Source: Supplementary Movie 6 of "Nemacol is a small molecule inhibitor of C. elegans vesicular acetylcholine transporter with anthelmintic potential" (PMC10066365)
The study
The authors examine Nemacol, a nitrophenyl-piperazine small molecule taken from an earlier screen on worm movement. They place C. elegans on agar containing the compound, score locomotion before and after a touch, look for the compound's target, and test related compounds on parasitic nematodes.

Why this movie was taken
It is an example for the scoring of motor behaviour. Wild-type worms (young adults in the scoring assay) are on solid medium with 60 µM Nemacol-1 and 1% DMSO, with a lawn of OP50 E. coli as food, and were filmed after 80 min of exposure. Single-panel greyscale view through a stereomicroscope, with no fluorescent marker. The thick dark rod that enters the field is the platinum wire used to touch a worm. The description refers to one animal, but several are in view; which one is meant is judged from the touch. Scale bar 100 µm. No clock is printed and the frame interval is not stated; many frames are repeats.

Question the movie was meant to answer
How does the worm behave before and after being touched with the wire?

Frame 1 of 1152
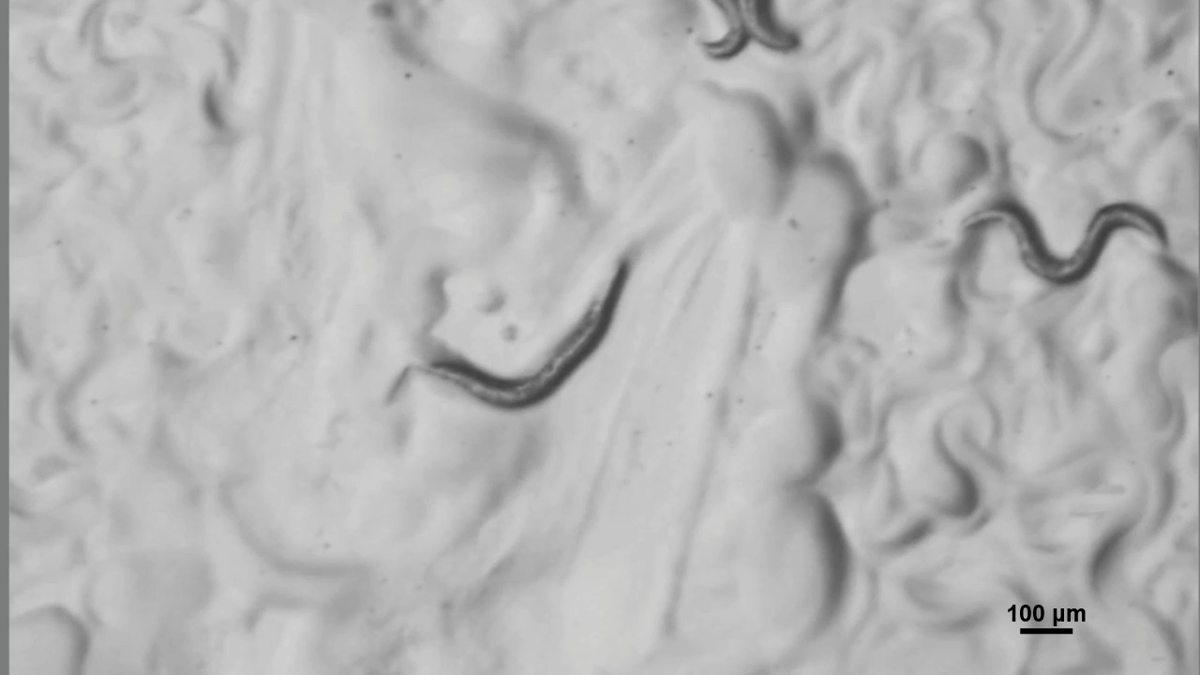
The system is the nematode's touch-to-movement circuit. In untreated worms, cholinergic motor neurons excite body-wall muscle on one side while GABA neurons relax the opposite side, so alternating dorsal and ventral bends travel along the body and push it over the agar. Command interneurons choose forward or backward crawling. Touch neurons feed them: gentle touch to the anterior normally drives reversal and to the posterior drives forward escape, while a wire can also recruit harsh-touch cells.

After 80 min on Nemacol-1, the experiment compares spontaneous movement with the response to touch. This could help separate a worm that merely lacks drive to crawl from one whose neuromuscular output cannot produce a coordinated wave.

No wire is in view yet, so this is the pre-touch state. The central worm holds one broad, shallow bend, its finely tapered end probably the tail, whereas the neighbour near the lawn's edge of winding furrows holds a deeper, multi-bend sinusoid. The central worm is therefore not tightly coiled, and the neighbour's muscles can hold opposing bends. Curved furrows in the bacterial lawn probably record earlier crawling. Posture alone cannot show paralysis; a pausing worm could look the same, so later frames must test for movement.

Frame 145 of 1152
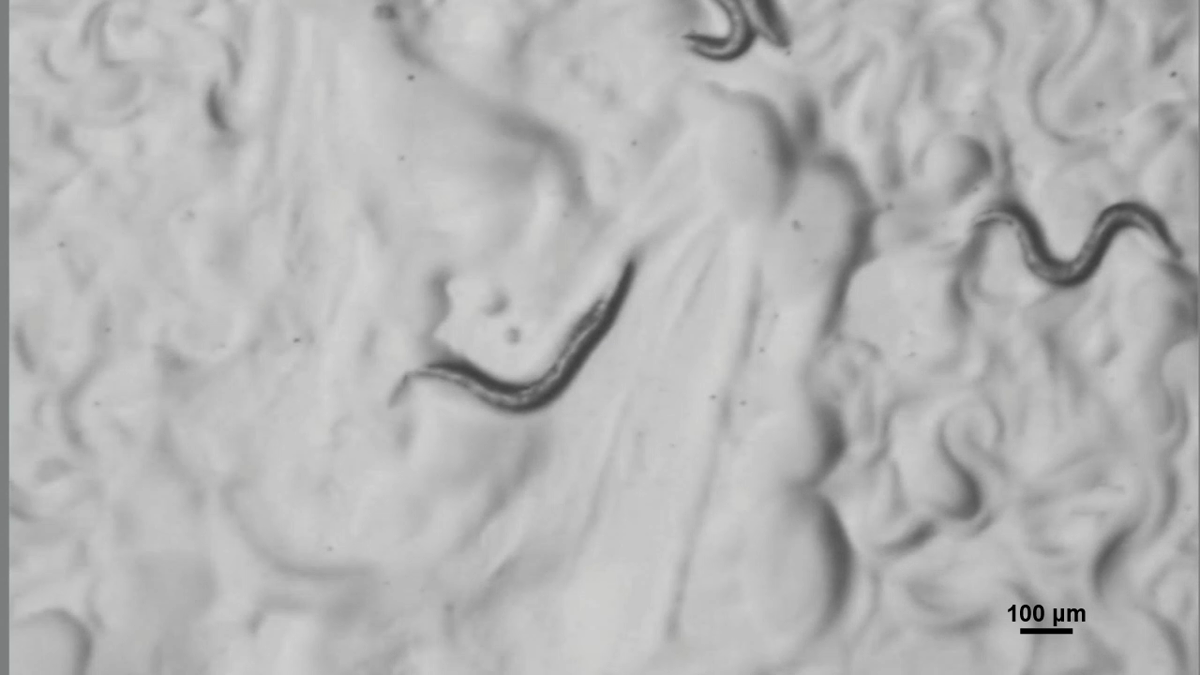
The worms' motor system is quiet but not silent before touch. The central worm makes no net advance along the lawn: its front tip stays within about 10 µm once the drift of the whole field is allowed for. Its front half does reshape slightly, by a few tens of micrometres at most, from a smooth rise into a straighter, faintly wavy line, with no wire near it. Its motor circuit is therefore launching no travelling wave, but some local muscle activity probably remains.

The neighbour does move a little. Its far tip, next to the winding furrows, pushes on by a few tens of micrometres while the deep bends stay almost fixed on the agar. This looks like slow creep along its own track, so its muscles still generate some force. The animal at the lawn's upper part, only partly in view, also extends its hooked end and reshapes its curve.

Probably Nemacol-1 lowers the drive to crawl without abolishing contraction, but worms dwelling on food can also pause, and no untreated worm is shown for comparison. No wire has appeared, so touch responsiveness is untested.

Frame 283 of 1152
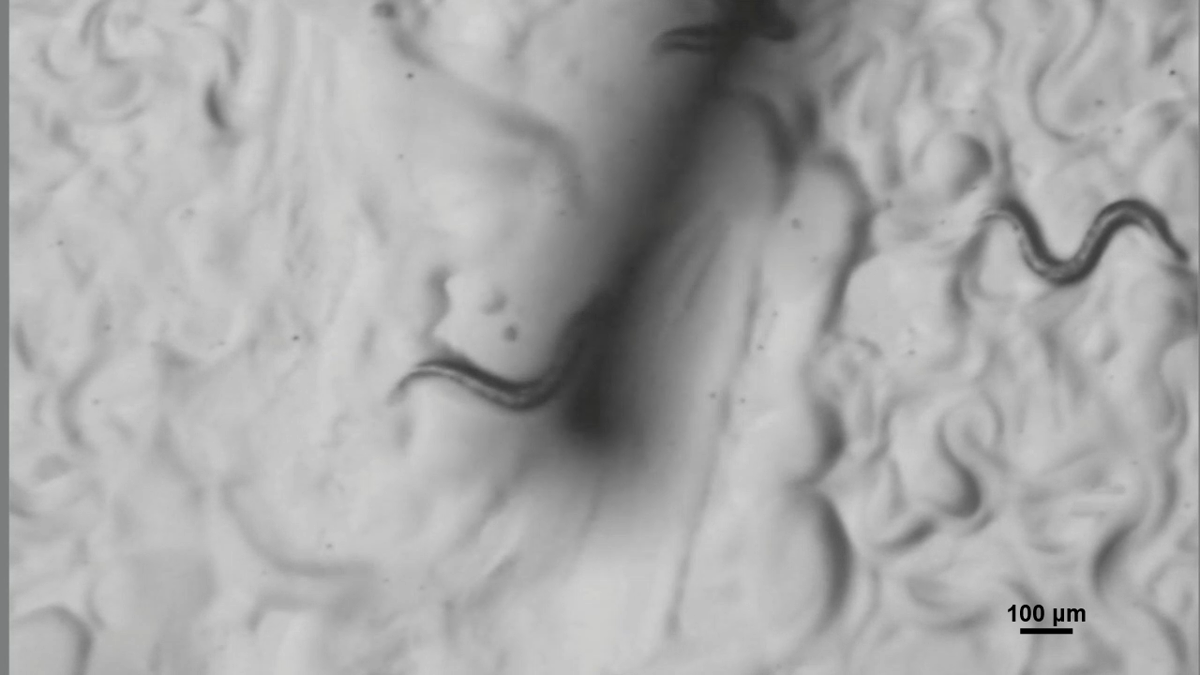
The test shifts from spontaneous drive to evoked response. The central worm holds its broad bend almost unchanged while the wire's shadow approaches, so its motor circuit launches no wave on its own. Its posterior does make one small change: the sharp kink at the presumed tail rounds into a smooth hook, and the arch in front of it deepens slightly, while the tail tip hardly moves. This happens before any shadow reaches the worm, so the wire did not push it. Weak contraction of posterior muscle is likely, although the tail could also be settling slowly in its furrow.

Now the blurred wire lies across the thicker half, probably the anterior, hiding that part. The wire is out of focus, so contact is uncertain. If it presses the anterior, touch neurons would normally excite reversal command interneurons, yet no backward travel is visible so far.

The animal at the lawn's upper part keeps extending its hooked end before the wire partly covers it, and the neighbour barely creeps. Movement on the compound is therefore weak but not abolished.

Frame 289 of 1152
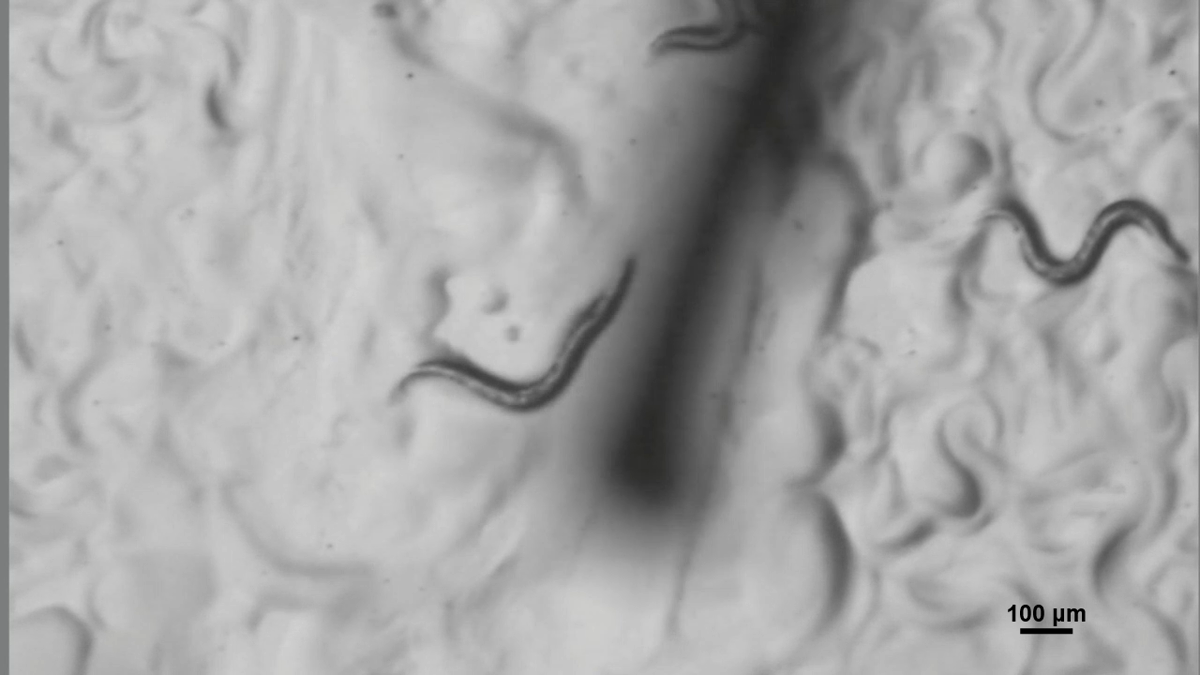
The central worm's motor circuit still shows no escape response as the wire slides off its side. The exposed front half, probably the anterior, lies nearly straight and ends in a narrow tip. The main bend and the presumed tail stay where they were, so no body wave is travelling and the worm is not backing up. The slight posterior arching, which began before the wire came near, neither spreads nor relaxes. It fits a weak held posture better than the start of reversal.

If the wire did touch the worm, touch neurons in an untreated animal would usually trigger reversal quickly. The failure here could lie in sensing, in the command interneurons or in motor output, and the movie cannot separate these. These few frames may also be too short for a response to develop, and a light or missed contact remains possible. The deeply bent neighbour keeps its posture, and the upper animal shows no clear crawling as more of its body is uncovered.

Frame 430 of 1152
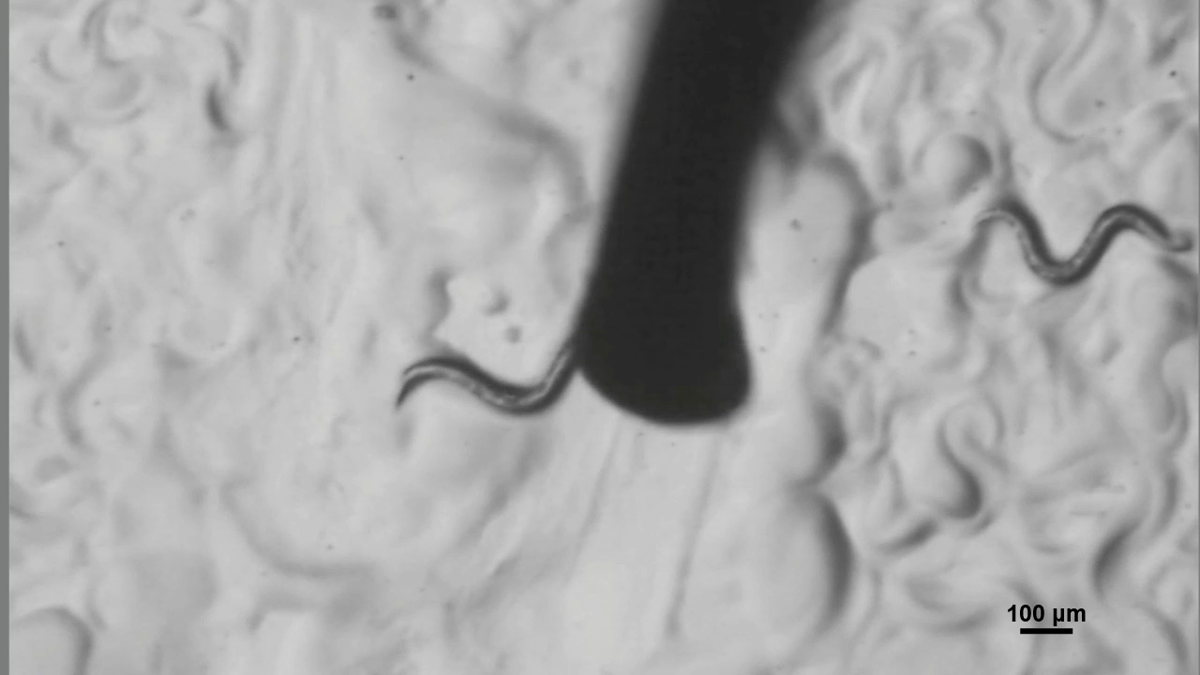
The worm's touch circuit now gets a real stimulus. The wire is sharp at the lawn surface, presses on the presumed anterior, lifts, and returns, leaving a fresh scrape beside the head and the front half swung over to a straighter line. The earlier blurred pass was therefore probably above the worm, and its lack of response should not be counted.

Still, no sustained reversal follows. After the first press the posterior does not change at all. During the second, within a few frames, the posterior arch deepens and the presumed tail's outline fills roughly 35 µm more of its furrow, giving a sharper hook. That is the direction of a reversal, but the body just ahead hardly slides, no wave runs along it, and the movement stops while the wire is still pressing. The wire could be pushing the body together, or the posterior muscles could be contracting briefly and weakly without propagating the bend. The swing of the front half follows the wire, so it is probably passive.

The untouched neighbour re-angles its tip at the field's edge while its main bends stay put, so local contraction persists. A weak motor output or a sensory or command failure would all fit.

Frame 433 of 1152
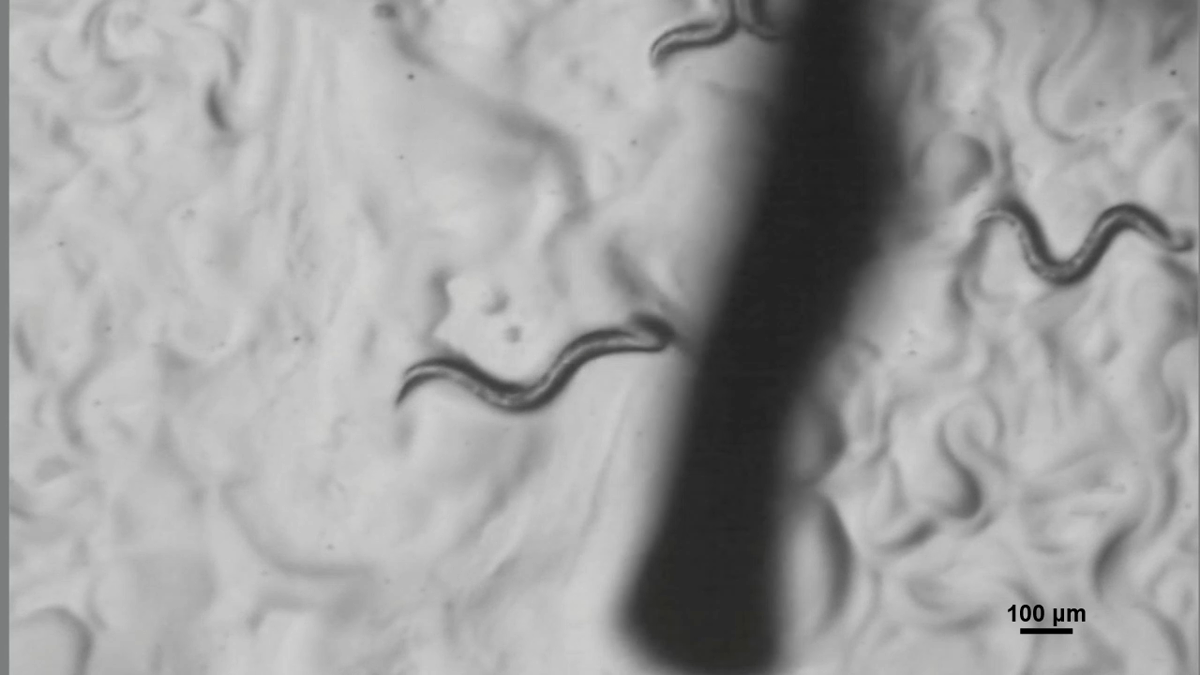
The central worm's motor circuit still produces no escape in the first few frames after the wire lifts away. The presumed tail and posterior arch stay exactly where they were, with no wave running through them and no backing up. The arch does not relax when the load comes off, so it is not simply elastic bending under the wire. Either the body-wall muscles hold it, or friction and the film of liquid pin the body to the agar.

The uncovered anterior now curves over from the arch and ends in a sharp kink beside the fresh scrape. That kink could be the head folded back by the wire, an active head bend, or lawn pushed up against it. Because it lies exactly where the wire pressed, passive folding is the likeliest.

The deeply bent neighbour keeps its posture. So little time has passed that a delayed response remains possible; unfolding of the head without the wire would show active muscle.

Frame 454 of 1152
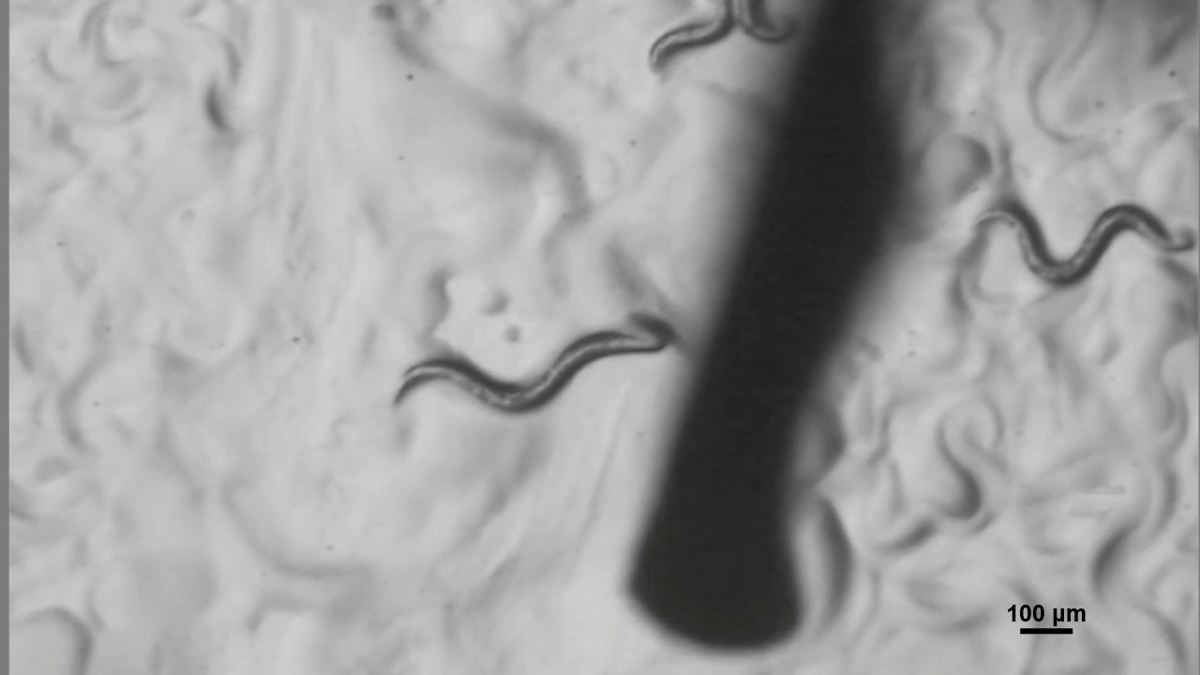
The central worm still mounts no escape during the pause between touches. The wire hovers beside it without pressing, yet the kink at the presumed head neither unfolds nor deepens, and the posterior arch and hooked tail keep their shape. No bend travels along the body and the worm does not back away.

The unchanged kink fits a head left folded by the wire, with neck and head muscles not pulling it straight. A held contraction, or lawn and surface film pinning the head, could look the same. An untreated worm would usually begin reversing soon after such a touch, but without a known frame interval I cannot say how overdue a response is.

The deeply bent neighbour is also still, and the upper animal only becomes more exposed as the wire shifts. The wire's edge is now sharper, so it is probably being lowered again, and another touch may follow.

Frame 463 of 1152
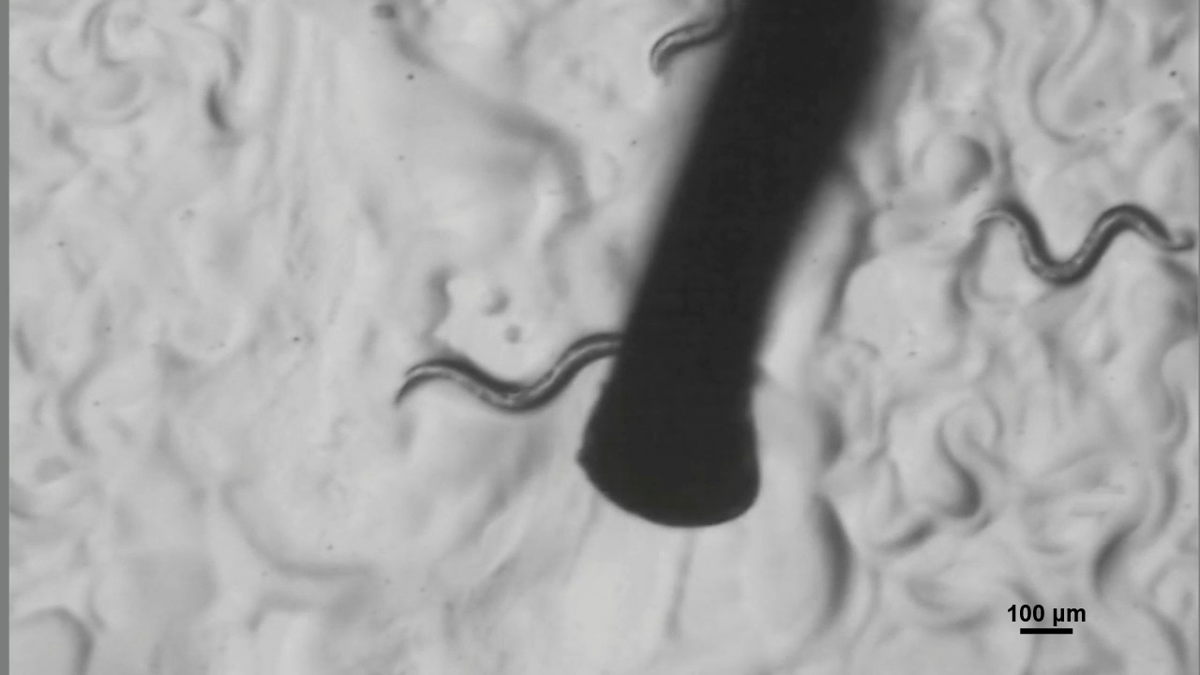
The worm's touch circuit is probably being stimulated again at the head, but no motor response shows outside the covered region. The wire comes down to the lawn and draws back, its edge first meeting the kinked head and then covering it along with the front of the body. Over the same frames the posterior arch, main bend and hooked tail stay where they were. No bend enters the visible body, and the tail does not move back as it would if the worm were reversing.

The exposed body is not dragged by the wire either, so this pass may be light. The tip is sharp at the lawn surface, but the shaft slopes upward and could cross the head with little pressure. The fold may be changing underneath, out of sight. Sensory failure and weak motor output therefore remain unresolved, and the head must be seen again to judge a response. The deeply bent neighbour also holds its posture.

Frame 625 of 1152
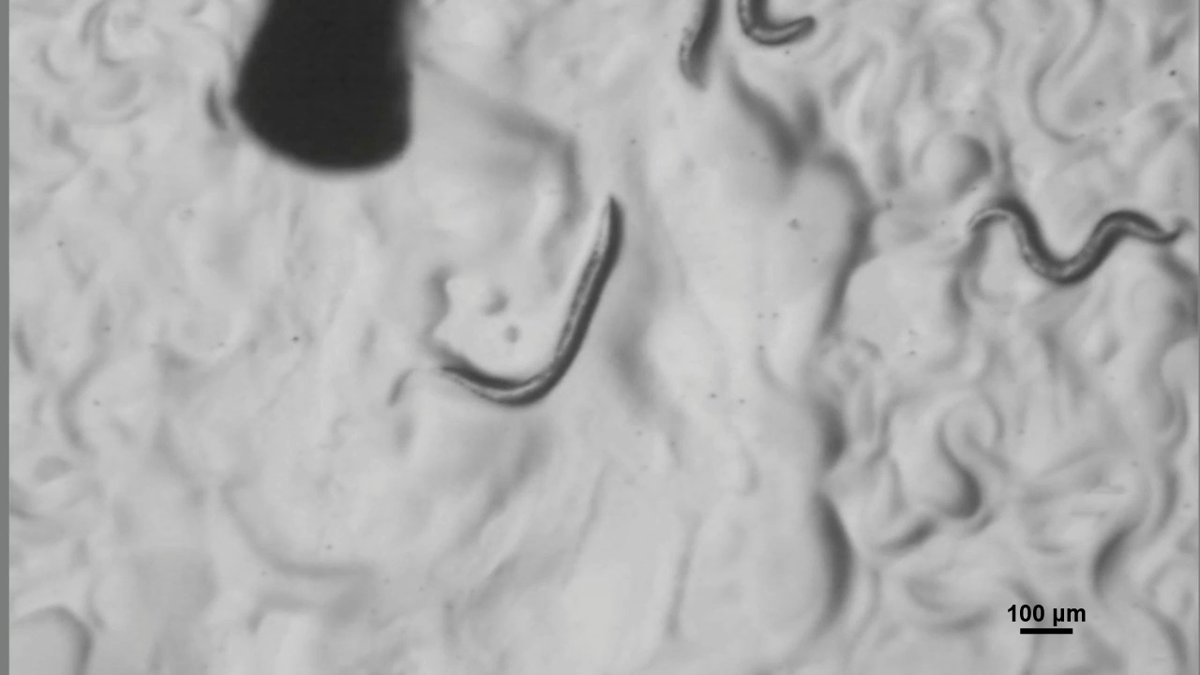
The worm's body has been repositioned, most likely dragged by the wire rather than driven by its own muscles. As the wire withdraws, the kinked head straightens and the front half swings out along the path of withdrawal. The presumed tail slides roughly 100 µm along its own track, leaving its old hooked outline in the lawn. That shift is headward, opposite to the reversal expected from an anterior touch. Brief forward crawling under the wire cannot be ruled out, but it would have had to stop as soon as the wire left. The last contact was therefore probably firmer than I judged.

The worm then holds this J-shape, with a nearly straight front half, while the wire moves around the lawn on its tail side without clearly touching it. No wave forms and the head does not forage, so motor output stays almost absent after a strong mechanical stimulus. Sensory or command failure still fits. The neighbour's end shifts only slightly. One end of the upper animal was probably displaced by the wire, but its other end slowly unhooks while the wire is elsewhere, so that animal can still bend on its own.

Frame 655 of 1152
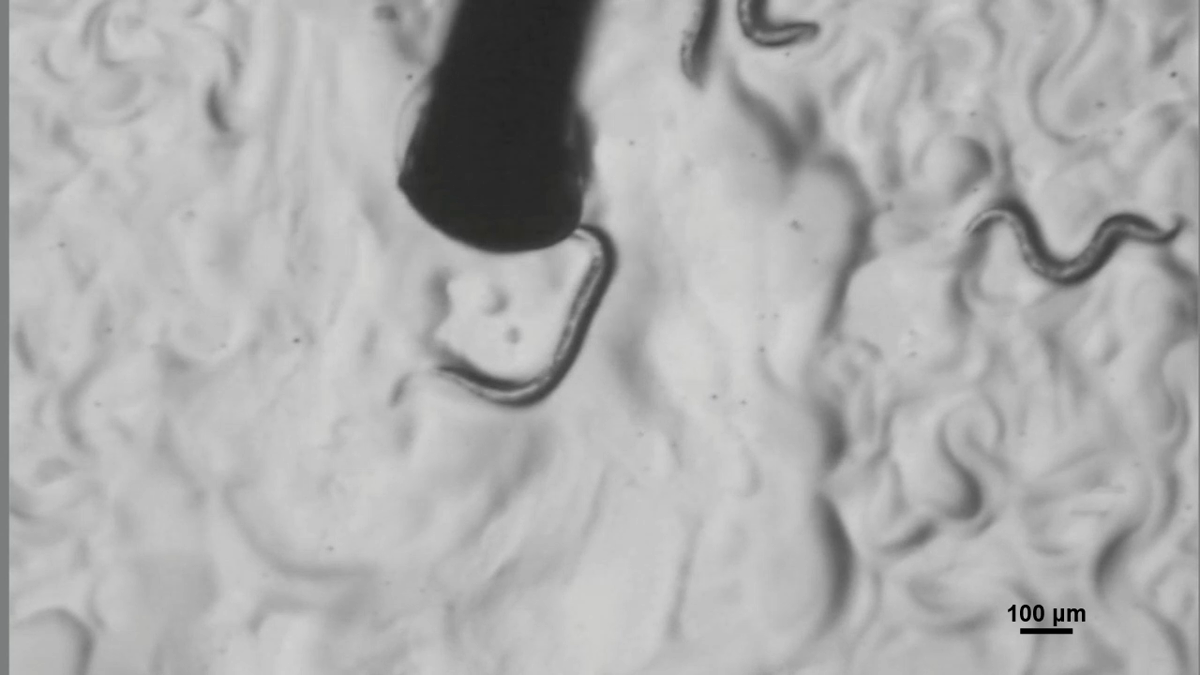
The worm's head is being touched again, and the only change is a local fold at the contact. The wire, in focus at the lawn surface, now meets the front end. Roughly the last 70 µm of the body, straight a moment ago, turns sharply toward the wire and disappears at its edge. Behind that bend, the front half, main arch and presumed tail stay where they were, so no wave spreads backward and the worm does not reverse.

The wire, or the liquid film around it, probably pulled the head over. An active head bend is possible, because head muscles have their own motor neurons and can bend separately from the body, but the matching position of wire and fold favours passive bending. The anterior has now been pressed or bent several times, so a missed contact is a less likely explanation for the absent escape. Sensory, command and motor failure remain unseparated. The deeply bent neighbour holds still.

